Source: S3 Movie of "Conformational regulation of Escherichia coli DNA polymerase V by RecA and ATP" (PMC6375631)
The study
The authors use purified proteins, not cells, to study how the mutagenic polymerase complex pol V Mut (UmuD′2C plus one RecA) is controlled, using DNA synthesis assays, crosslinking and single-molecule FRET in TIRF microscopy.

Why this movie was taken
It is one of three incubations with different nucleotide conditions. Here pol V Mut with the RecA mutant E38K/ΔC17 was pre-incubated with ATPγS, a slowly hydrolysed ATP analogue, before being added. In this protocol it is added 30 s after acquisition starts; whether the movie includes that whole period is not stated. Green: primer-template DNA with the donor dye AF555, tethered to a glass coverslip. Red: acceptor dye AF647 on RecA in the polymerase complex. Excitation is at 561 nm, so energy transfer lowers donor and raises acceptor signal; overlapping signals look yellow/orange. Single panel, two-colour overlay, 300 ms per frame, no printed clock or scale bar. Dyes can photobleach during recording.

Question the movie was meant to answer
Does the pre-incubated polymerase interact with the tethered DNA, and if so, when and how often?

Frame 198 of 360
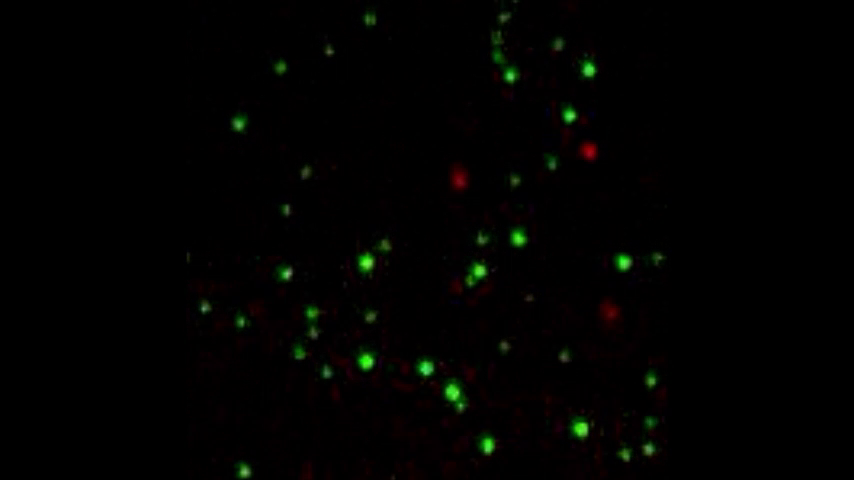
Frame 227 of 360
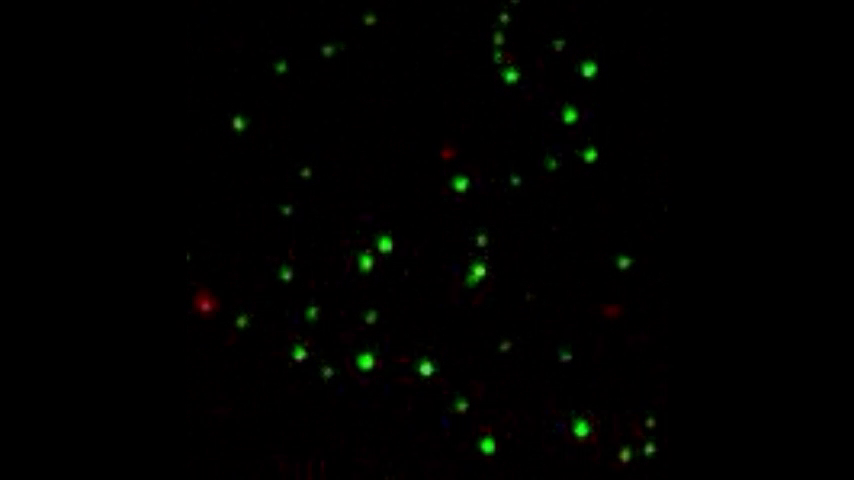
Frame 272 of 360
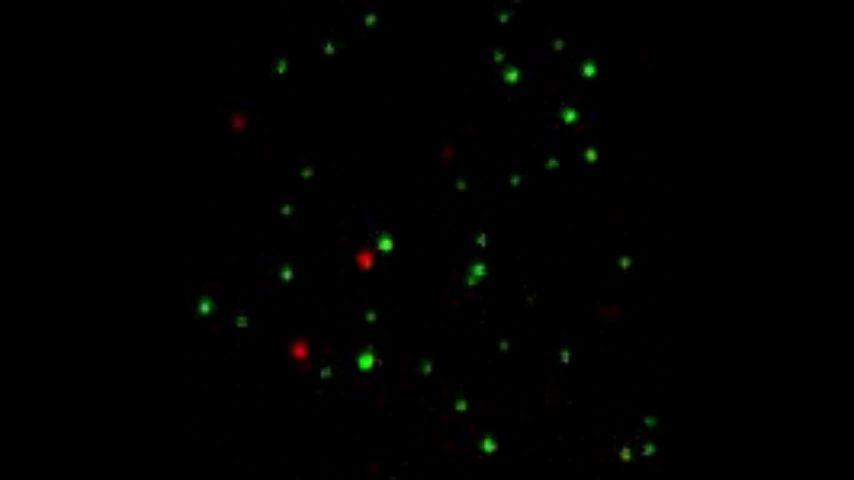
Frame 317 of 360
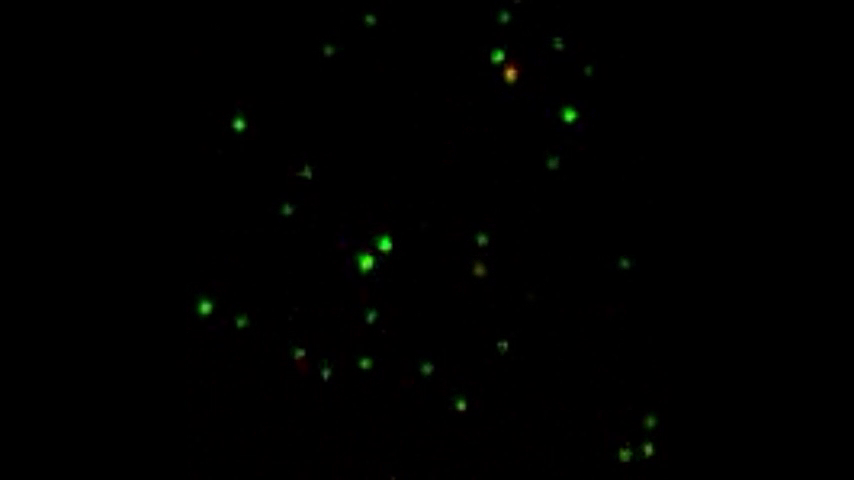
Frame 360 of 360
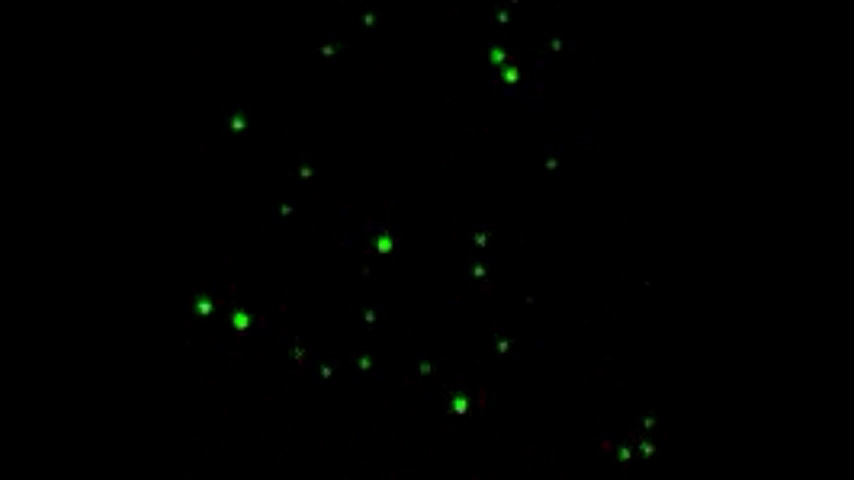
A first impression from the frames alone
A DNA holds the enhanced donor state for about 45 s with no visible transfer. Seen: this donor nearly triples at 210-211 and is still bright in the last frame, while its neighbour goes through long transfer stays. No clear AF647 signal appears on it. Inference: polymerase may sit on the DNA with bleached, dark or unlabelled RecA, with RecA held too far for transfer, or after RecA has left UmuD'2C behind. The last option would be mechanistically important because RecA is the regulatory subunit. An acceptor-dark bound state this long would make transfer dwell times a poor measure of residence.

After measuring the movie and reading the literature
A bright DNA hints at unseen bound protein
One tethered DNA suddenly becomes about 2.7 times brighter on the display and stays so for at least 44 seconds without visible energy transfer; 22 of 68 usable DNAs in this movie show a sustained rise, which suggests, but does not prove, that protein can remain on DNA when the transfer signal is absent.

No test available here can show what causes the bright state: there is no label on UmuC, no direct excitation of the RecA dye, and no movie with ATPγS alone or RecA alone. What follows separates what is seen from what is inferred.

Seen. The polymerase is visible only through its RecA subunit, by energy transfer from the DNA dye. The candidate DNA brightens without transfer: donor 6,300 to 23,000 units over frames 210-215, unchanged to the last frame, at least 44 s later, with red rising only as bleed-through would. Its one-frame red blip at onset is not separable from chance.

It is not alone. A sustained 1.75-fold rise occurs in 22 of 68 usable DNAs in S3, 5 of 111 in S2 after ATPγS, and 0 of 70 in S1 with labelled polymerase but no ATPγS. In S3, 16 of 35 transfer episodes pass directly into it and six start from it. One DNA returns to 0.76 of baseline after 148 frames.

Counts against. Nineteen of 35 S3 transfer episodes do not lead to the bright state, nor do any of nine in S2. Thirteen of 29 S3 bright runs lack a clear red signal at entry. The target's centre shifted by 1.1-1.7 px relative to reference spots, and it never bleaches, so a second DNA is unlikely but not excluded for this molecule. The transfer classifier also misfires in S1, on captions and at a few other spots.

Inferred. The simplest reading is protein-induced enhancement: the dye lies 5-6 bp behind the primer end by the printed sequences, and AF555 is affected by a bound polymerase. The acceptor would be bleached, dark or missing. RecA departure is possible, but bulk measurements found the complex intact. A RecA E38K cluster on the overhang is another rival.

In print. The source passages and Figs 7-9 define binding by transfer, give 6.1 s, and show at most small donor rises. The nearest paper, PMC4001326, reports that this mutant with ATPγS stays on DNA at least 4 min. A transfer-free bound state could help explain the gap, though temperature, DNA and concentration may differ. Enhancement and long residence were both known; left as new is the bright state in this system and its exchange with transfer in one movie. Clipping makes 2.65 unreliable, contrasts differ between movies, and resampling could make 44 s about 57 s.

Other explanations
RecA has left UmuD'2C on the DNA (about 7%, included above): same signal expected. Against: labelled-RecA anisotropy reported pol V Mut intact with ATP/ATPγS, with DNA and during synthesis (PMC4001326), but in bulk and with wild-type RecA. Not testable here.
RecA cluster on the 15-nt overhang (about 12%): RecA E38K is proposed to cluster on 9-17 nt ssDNA (PMC5668366). For: would also need nucleotide, so S1 does not exclude it. Against: preparations reported free of RecA by activity; labelled RecA nearby should give transfer unless dark.
Second AF555-DNA landing (about 5%): against, 0/70 in S1 and direct exchange with transfer; 7 of 36 enhanced periods end in final darkness rather than at the older level. For, in this molecule: the relative centroid shift of 1.1-1.7 px; and the target never bleaches, so the two-step test cannot be made on it.
Spontaneous AF555 photophysics, or an ATPγS/buffer effect (about 8%): 0/70 in S1 argues against light alone; no ATPγS-only movie exists.
Display, focus or compression as sole cause (about 3%): cannot switch single spots independently for >100 frames, but distorts size and perhaps rise shape. Contrast differs between movies, so cross-movie ratios are not calibrated.
Undecided: about 7%.

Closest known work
Nearest: PMC4001326 (opened, passages), same lab and mutant, bulk anisotropy. With ATPγS the complex stays on DNA at least 4 min against trap; with ATP k_off 0.053/s; RecA stays with UmuD'2C. Same: long ATPγS residence. Differs: no single molecules, no donor enhancement, no link to smFRET dwell.
PMC5027553 (opened, passages): PIFE-FRET; AF555 affected by T7 polymerase, Cy3 up to about 2.7-fold with BamHI. Same: dye effect. Differs: proteins.
PMC10570931 (opened, passages): PIFE review, includes Klenow polymerase with Cy3.
PMC5668366 (opened, passages): RecA E38K clusters on short ssDNA; basis of a rival.
PMC8147279 (opened, passages): later pol V Mut paper, reuses the residence times; no enhancement found.
PMC4786781 (not opened, search abstract only): Cy3 enhancement reports unlabelled protein.
Left as new: the enhanced, transfer-free state in pol V Mut movies, and its exchange with transfer in S3.

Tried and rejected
First S1 traces used spots picked before a field shift near frame 45; discarded and repicked.
The simple up-step detector (S3 37, S2 40, S1 1 steps) gave many S2 hits from intensity fluctuation, some before ATPγS, and from captions; replaced by sustained ratio on isolated spots with the main caption sites excluded.
Nine S1 'transfer episodes': caption text at frames 63-75 explains several, but short or isolated red remained at five other spots, including 207,461 (frames 158-191) and 585,463 (144-233); these were not resolved and show the transfer classifier has false positives.
The frame-210 red blip as proof of arrival: rejected.
2.65 as a true brightness ratio: rejected because of display clipping.

